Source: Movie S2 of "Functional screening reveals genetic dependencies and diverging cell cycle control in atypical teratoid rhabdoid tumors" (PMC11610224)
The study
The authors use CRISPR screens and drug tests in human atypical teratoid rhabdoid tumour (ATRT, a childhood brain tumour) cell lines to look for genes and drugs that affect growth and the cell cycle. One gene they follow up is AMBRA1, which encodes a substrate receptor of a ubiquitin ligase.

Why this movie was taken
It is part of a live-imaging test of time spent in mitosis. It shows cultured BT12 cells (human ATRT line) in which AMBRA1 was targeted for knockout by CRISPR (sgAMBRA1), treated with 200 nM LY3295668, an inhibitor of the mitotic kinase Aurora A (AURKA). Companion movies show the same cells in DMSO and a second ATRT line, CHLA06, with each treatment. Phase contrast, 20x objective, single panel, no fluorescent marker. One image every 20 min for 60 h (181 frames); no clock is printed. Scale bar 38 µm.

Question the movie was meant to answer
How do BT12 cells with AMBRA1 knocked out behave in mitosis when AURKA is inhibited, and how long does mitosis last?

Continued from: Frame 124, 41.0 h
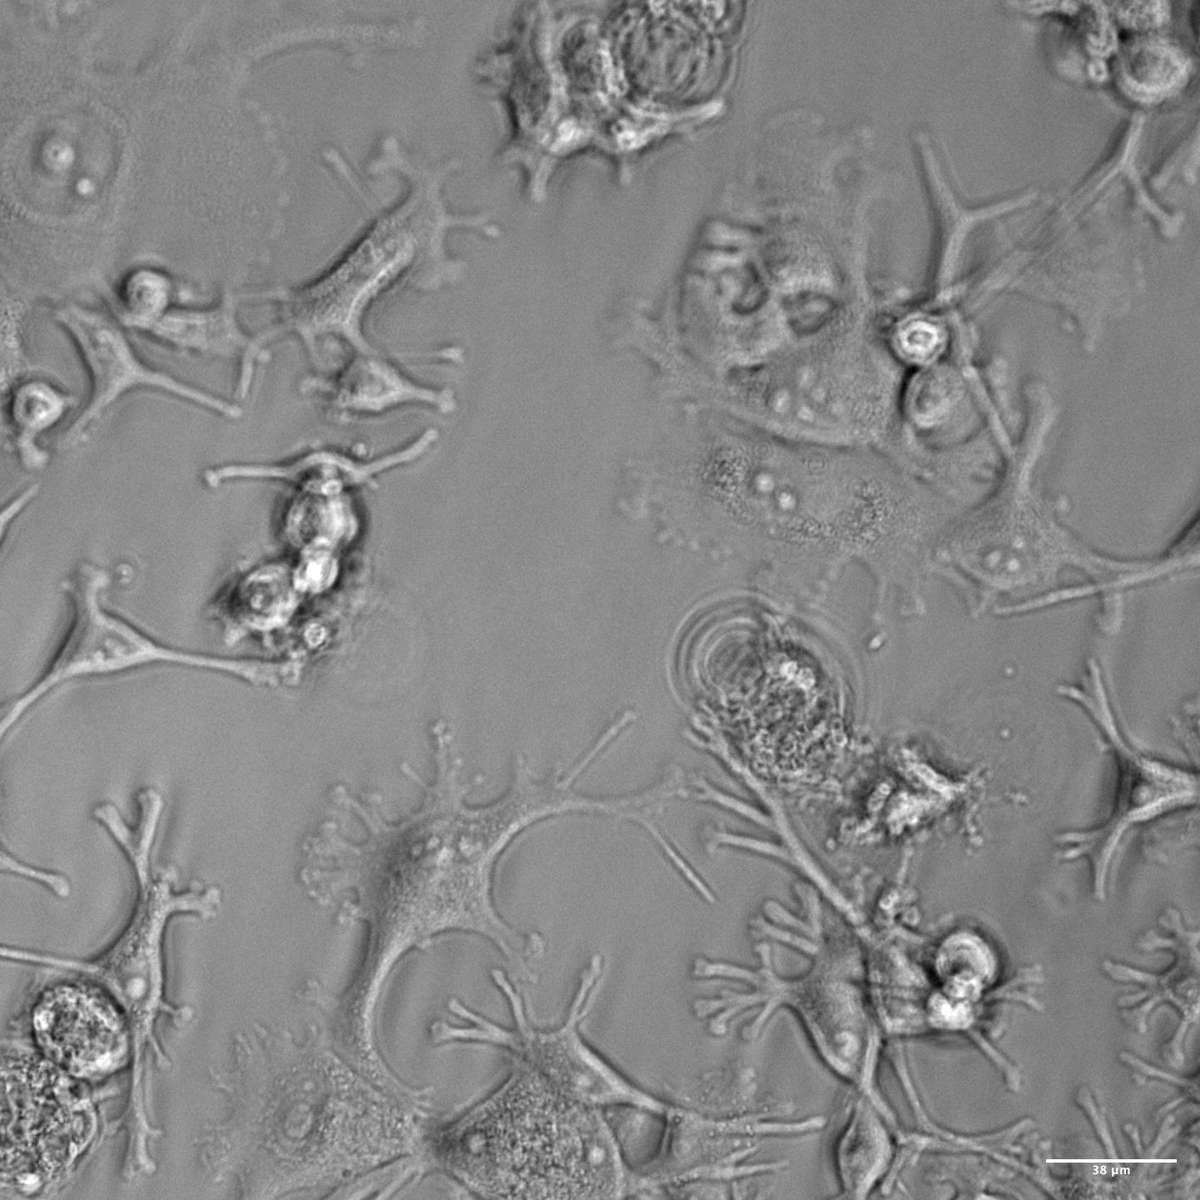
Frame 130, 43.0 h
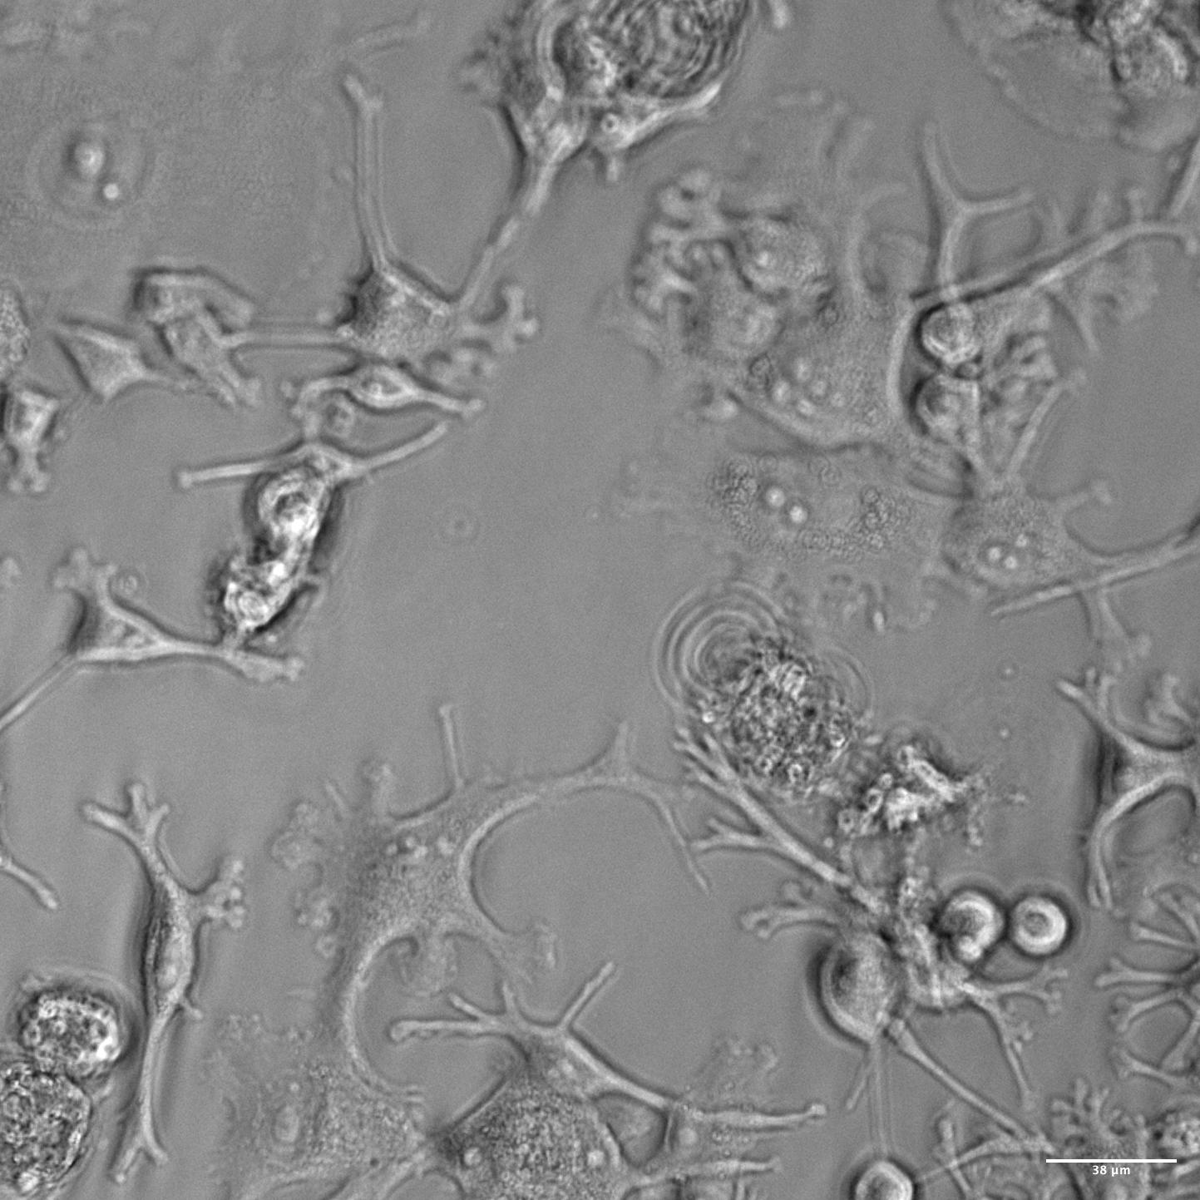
Two neighbouring cells in the lower-right cluster round up, probably entering mitosis, so Aurora A inhibition has not emptied the cycling pool by 43 h. One is flat with fanned fingers at 41.7 h; it withdraws most of them by 42.0–42.3 h and becomes an ovoid about 23 µm wide. The spindle-shaped cell beneath it becomes a small sphere by about 42.0 h, still tethered by thin strands. Neither has divided.

The pair born at 40.0 h in the upper central colony is respreading: the refractile daughter loses its halo by 42.3 h and fingered protrusions appear beside the two cells, suggesting re-adhesion after mitosis. Two small round left-hand cells also flatten.

The lower-right sphere and its companion separate into smooth spheres of roughly 19 and 17 µm, so my case for death weakens and poorly attached daughters become more plausible, although neither has respread. The slow left-cluster cell turns lumpy without clear daughters, leaving slippage, death or obscured division open.

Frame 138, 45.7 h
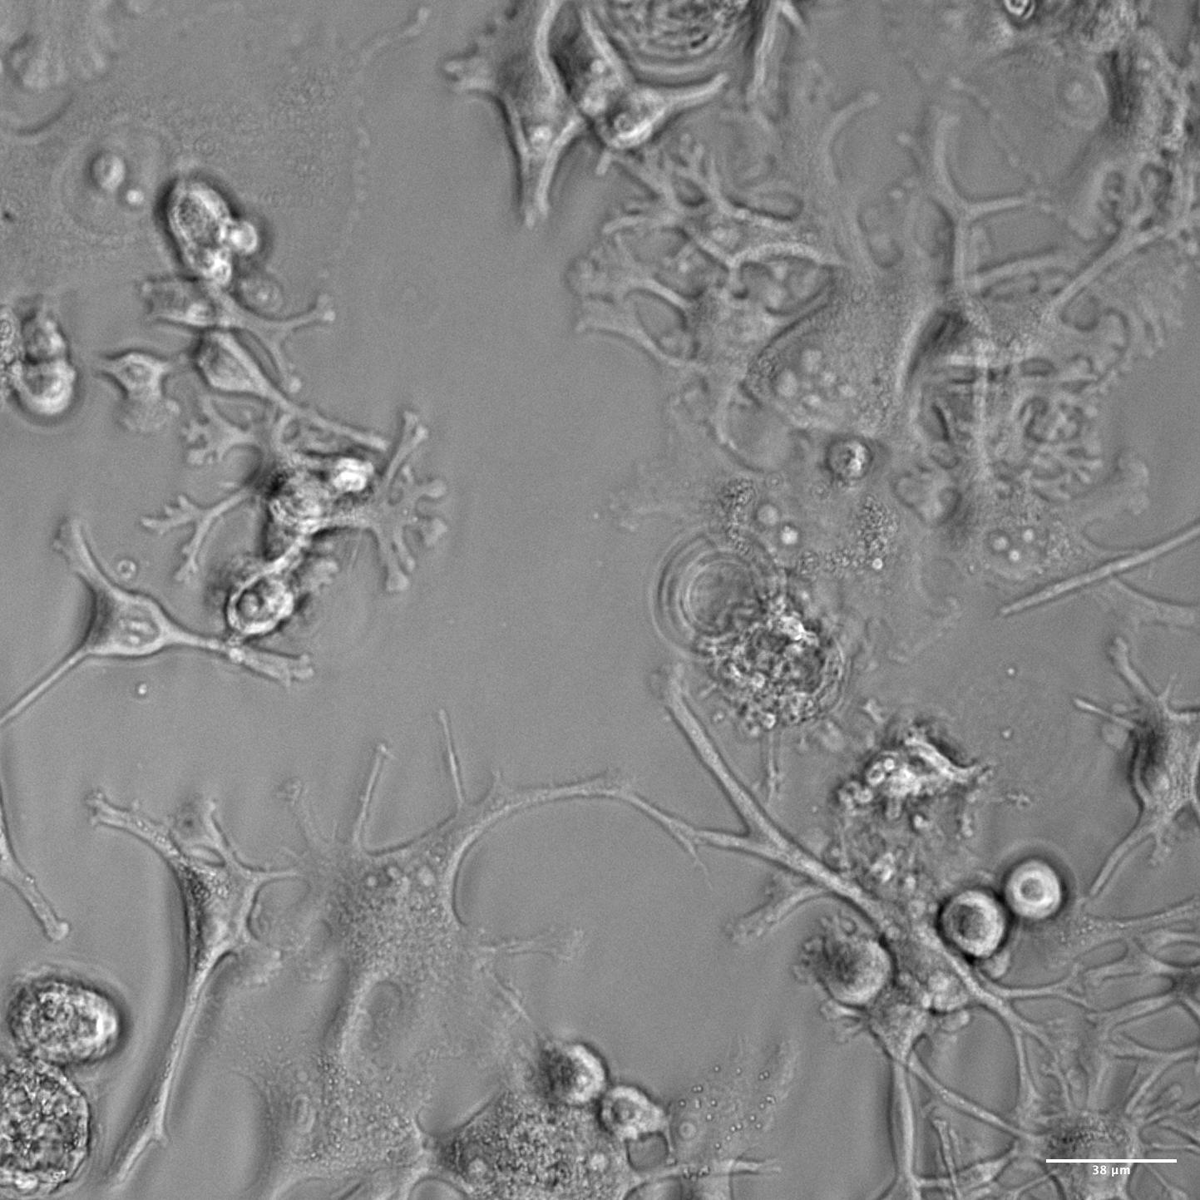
Mitosis remains fast in several Aurora A-inhibited cells. The lower-right ovoid splits in two by 43.3 h, within about 1.7 h of drawing in its fingers; the sphere tethered beneath it stays in place at the far end of its strand, so the two bodies are daughters, and both put out protrusions by 45.3 h. In the left cluster, a triangular cell is a sphere by 43.3 h and two small cells by 44.0 h, and at least one respreads. In the lower central group, the many-armed cell lying over its large neighbour gathers by 43.7 h and is two by 44.3 h. These sequences leave little room for a long checkpoint hold, though chromosome errors would be invisible.

The large long-armed left-cluster cell loses its anchors between 44.0 and 44.3 h and recoils into a rounded body. By 45.0 h it is lumpy with refractile knobs, so abnormal mitosis and blebbing death both remain possible. Nearby, the spindle-shaped cell lying across the refractile clump lets go and rounds onto it by 44.0 h, and by 45.0 h a cell with branched feet is spreading there. It may be that cell, or the slow one after slippage or a hidden division.

The two smooth lower-right spheres remain unspread about 11 h after rounding.

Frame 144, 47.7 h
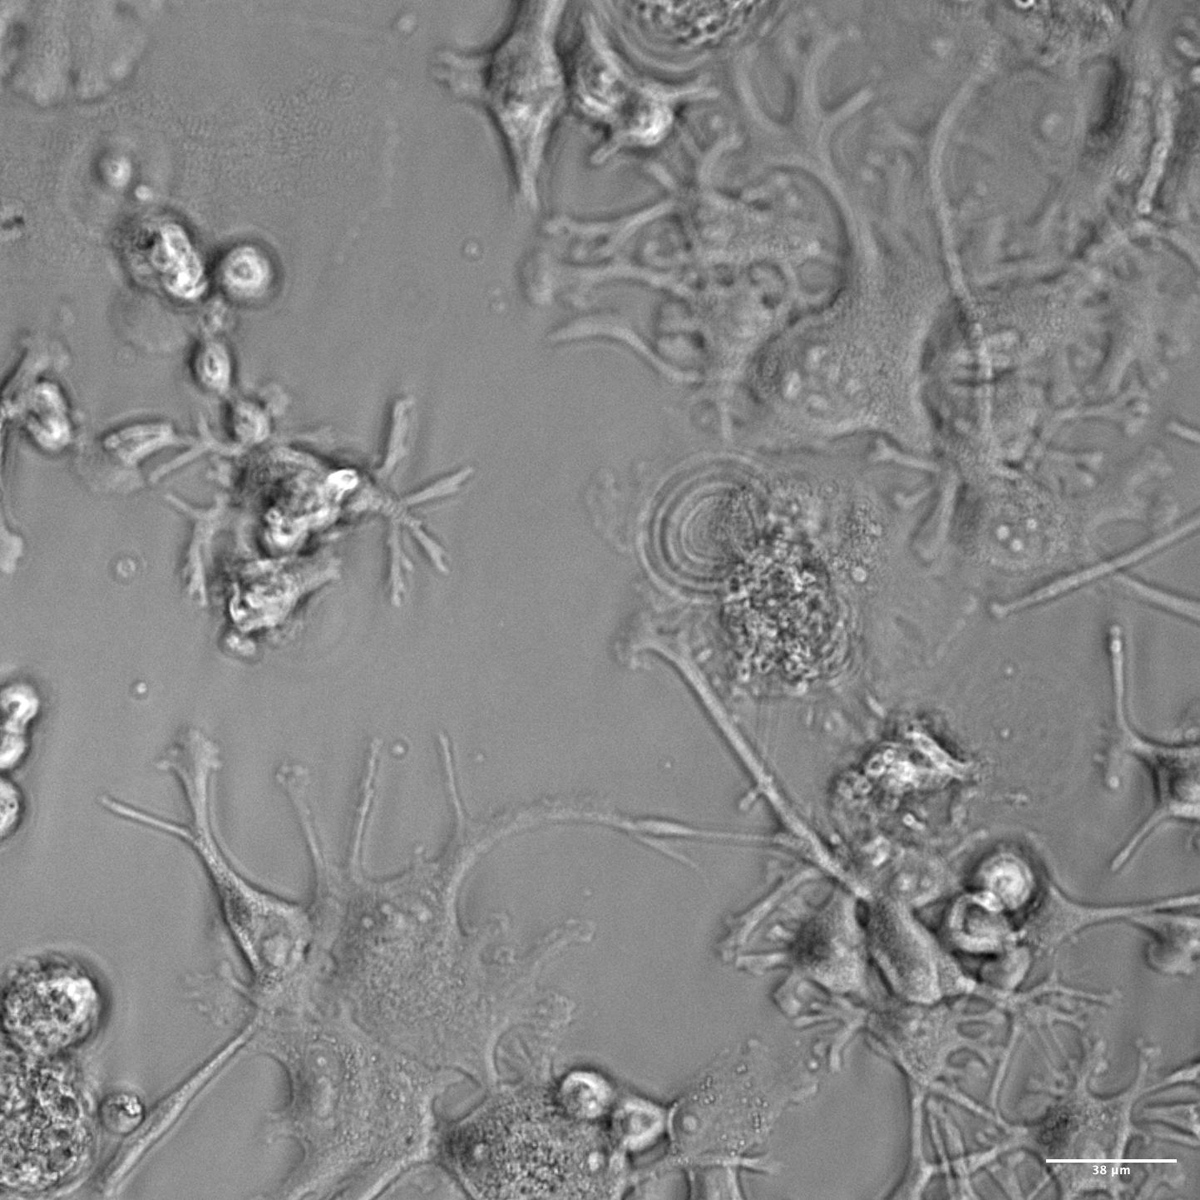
Aurora A-inhibited cells are still entering mitosis and finishing it quickly. In the left cluster, a spindle-shaped cell lets go of its long lower process by 46.0 h, is a sphere by 46.7 h and becomes two small, similar cells by 47.0 h, which begin to elongate. That is at most about 1.3 h, so its checkpoint was probably satisfied without a long hold, though chromosome errors would be invisible. The branched cell above withdraws its arms and is a smooth sphere of about 18 µm by 47.7 h, probably a new mitotic entry.

The three-pointed cell below abruptly loses its forward anchors between 46.3 and 46.7 h and recoils toward its trailing process. Several round bodies then appear at the edge of the field, but division cannot be confirmed there.

In the lower-right cluster, two adjoining cells regain shape, one with fans of new protrusions, which supports division of the earlier ovoid. The long-rounded spheres there now overlap, and the lower one loses its smooth outline, leaving spreading or deterioration open.

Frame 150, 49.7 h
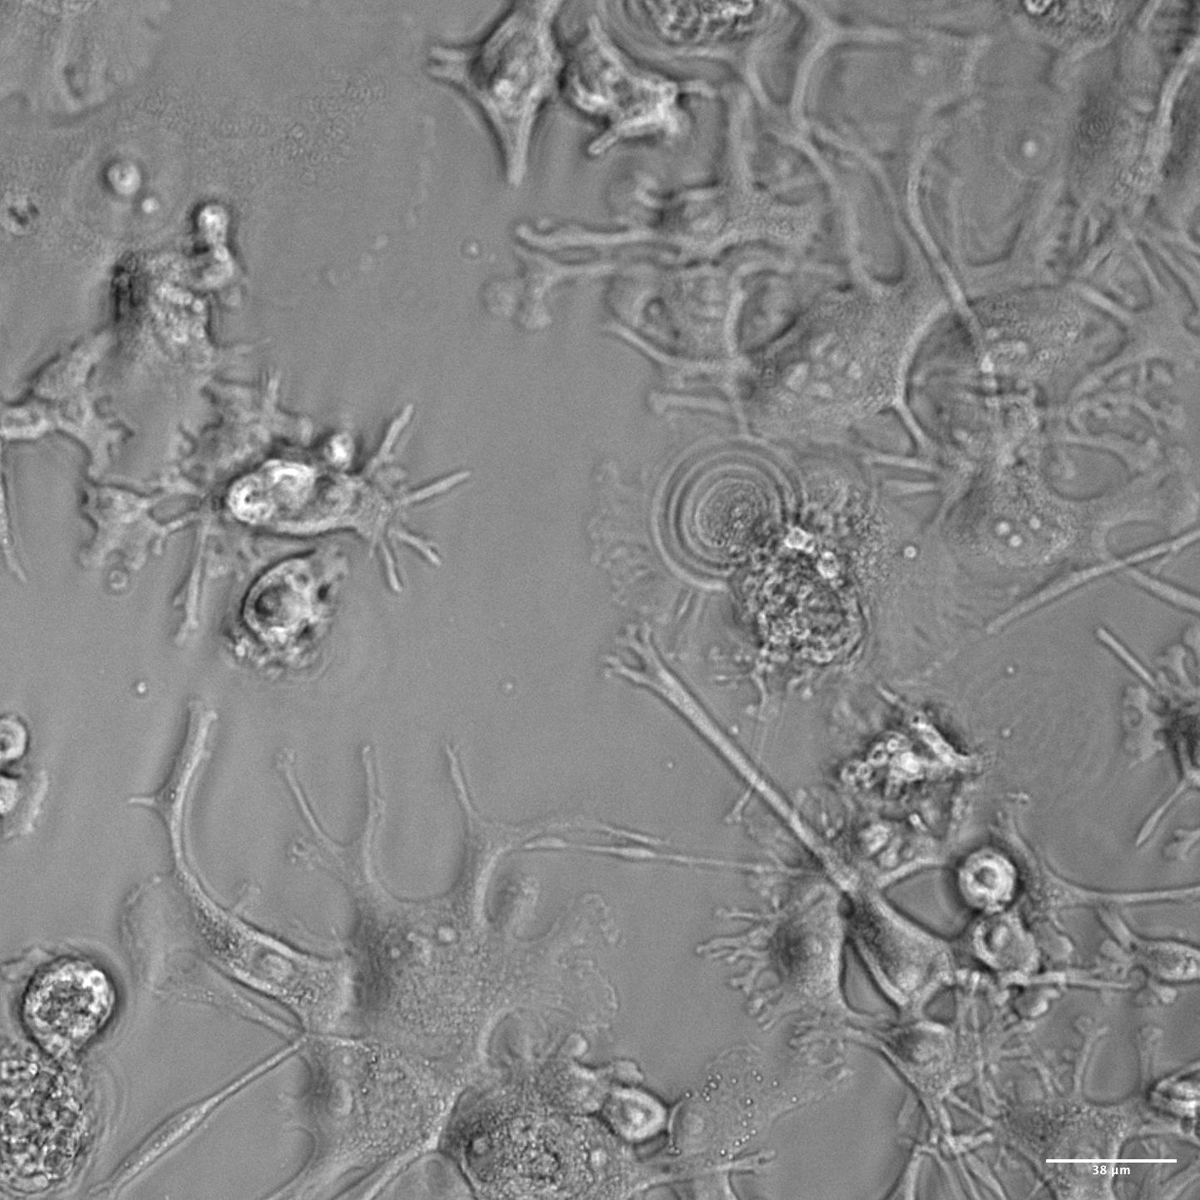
The branched left-cluster cell completes the mitosis it seemed to be entering, and Aurora A inhibition again causes no long hold. It is still a single sphere at 48.3 h and becomes two touching cells of roughly 11–13 µm by 48.7 h, about 1 h after it was first fully round. Both daughters remain compact at 49.7 h, and chromosome errors would not show.

The large cell beside the new pair, which recoiled at 44.3 h and then blebbed, flattens between 48.3 and 49.0 h into one granular sheet. It has survived, which argues against death, but no pair of daughters is visible, so mitotic slippage or failed cytokinesis are plausible outcomes, as is a non-mitotic contraction.

Around them, respreading dominates. The pair born at 47.0 h flattens into thin, fringed sheets by 49.3 h, so its daughters rebuild adhesions within about two hours. In the lower central group, a small round cell loses its halo and puts out knobby protrusions, probably a late-spreading daughter.

The cell with branched feet stays spread under its refractile globules, while the body below it becomes rounder around a large vacuole, so stress or early death looks likely there. In the lower-right cluster, one long-rounded sphere becomes angular, probably attaching, while the other stays round about 15 h after the original rounding, too long for an ordinary mitosis.

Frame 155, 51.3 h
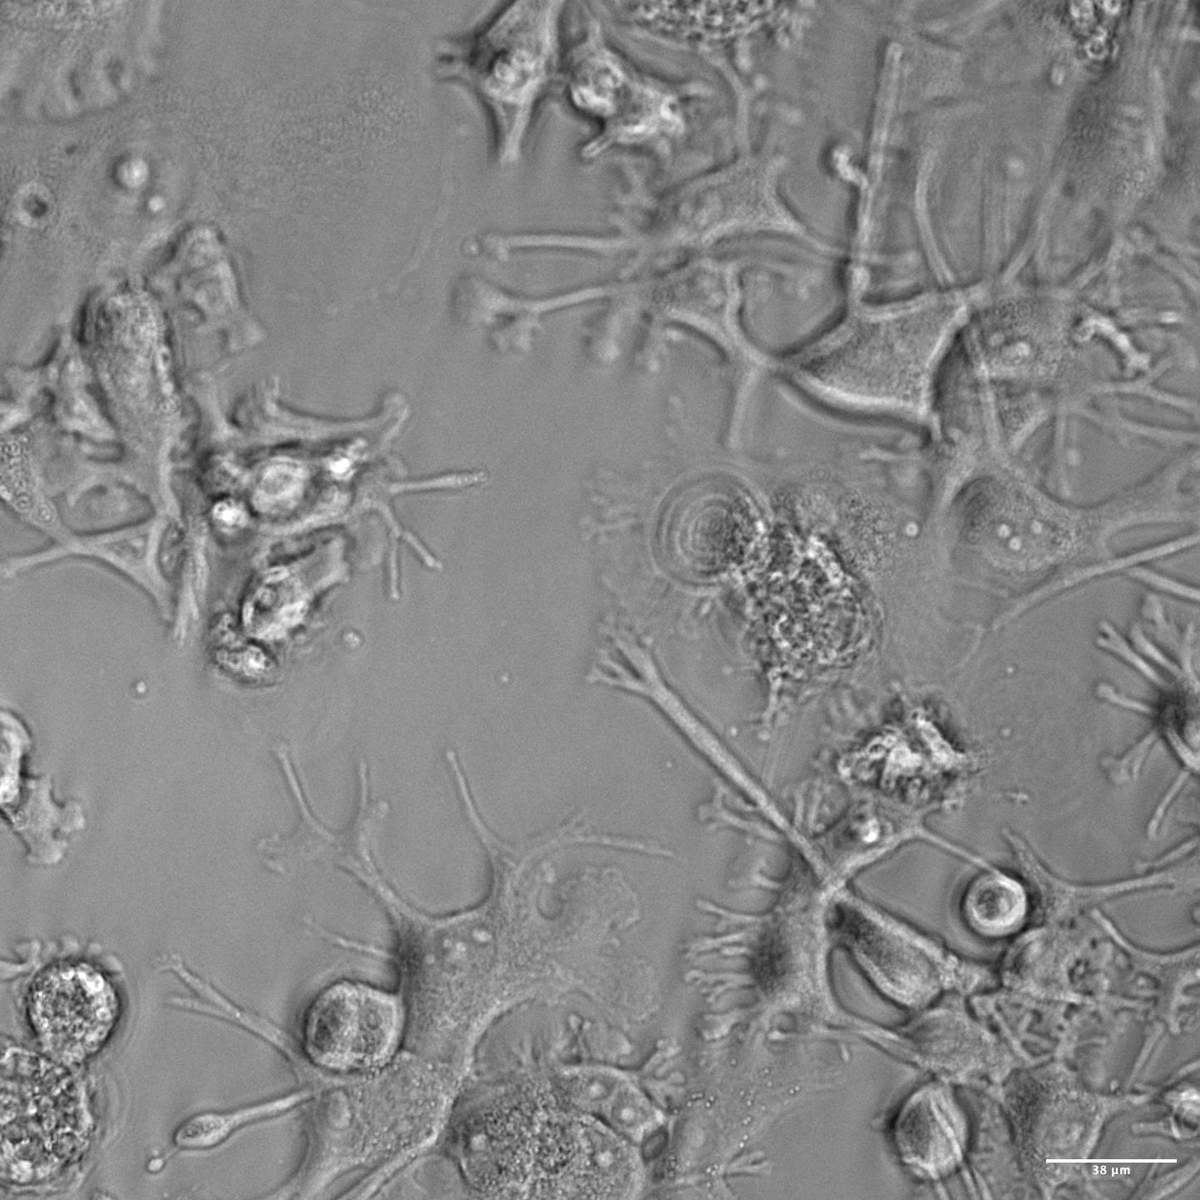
Aurora A-inhibited cells are still entering mitosis late in the treatment. In the lower central group, the cell with the long curved arm shortens its body by 50.3 h, loses that arm by 50.7 h and becomes a sphere of about 28 µm by 51.3 h, still held by thin side branches. Cortical actomyosin tension with loss of adhesion probably drives this. It has not divided. A large round cell also appears abruptly in the lower-right cluster at 51.3 h, possibly another entry.

In the upper central colony, a broad flat cell with several nucleoli pulls its margin inward between 50.0 and 50.3 h, becoming a raised, taut polygon on intact tethers. It is probably the cell that domed up without dividing at 14–17 h, now gathering a second time. Similar gathering preceded division here, but simple contraction remains possible.

Earlier daughters recover: the pair born by 48.7 h starts to flatten, and the lower central late spreader fans out and shows nucleoli, indicating interphase. The vacuolated cell flattens while knobs gather at its base, leaving recovery or blebbing open. One lower-right sphere is still round nearly 17 h after the original rounding, while its neighbour spreads.

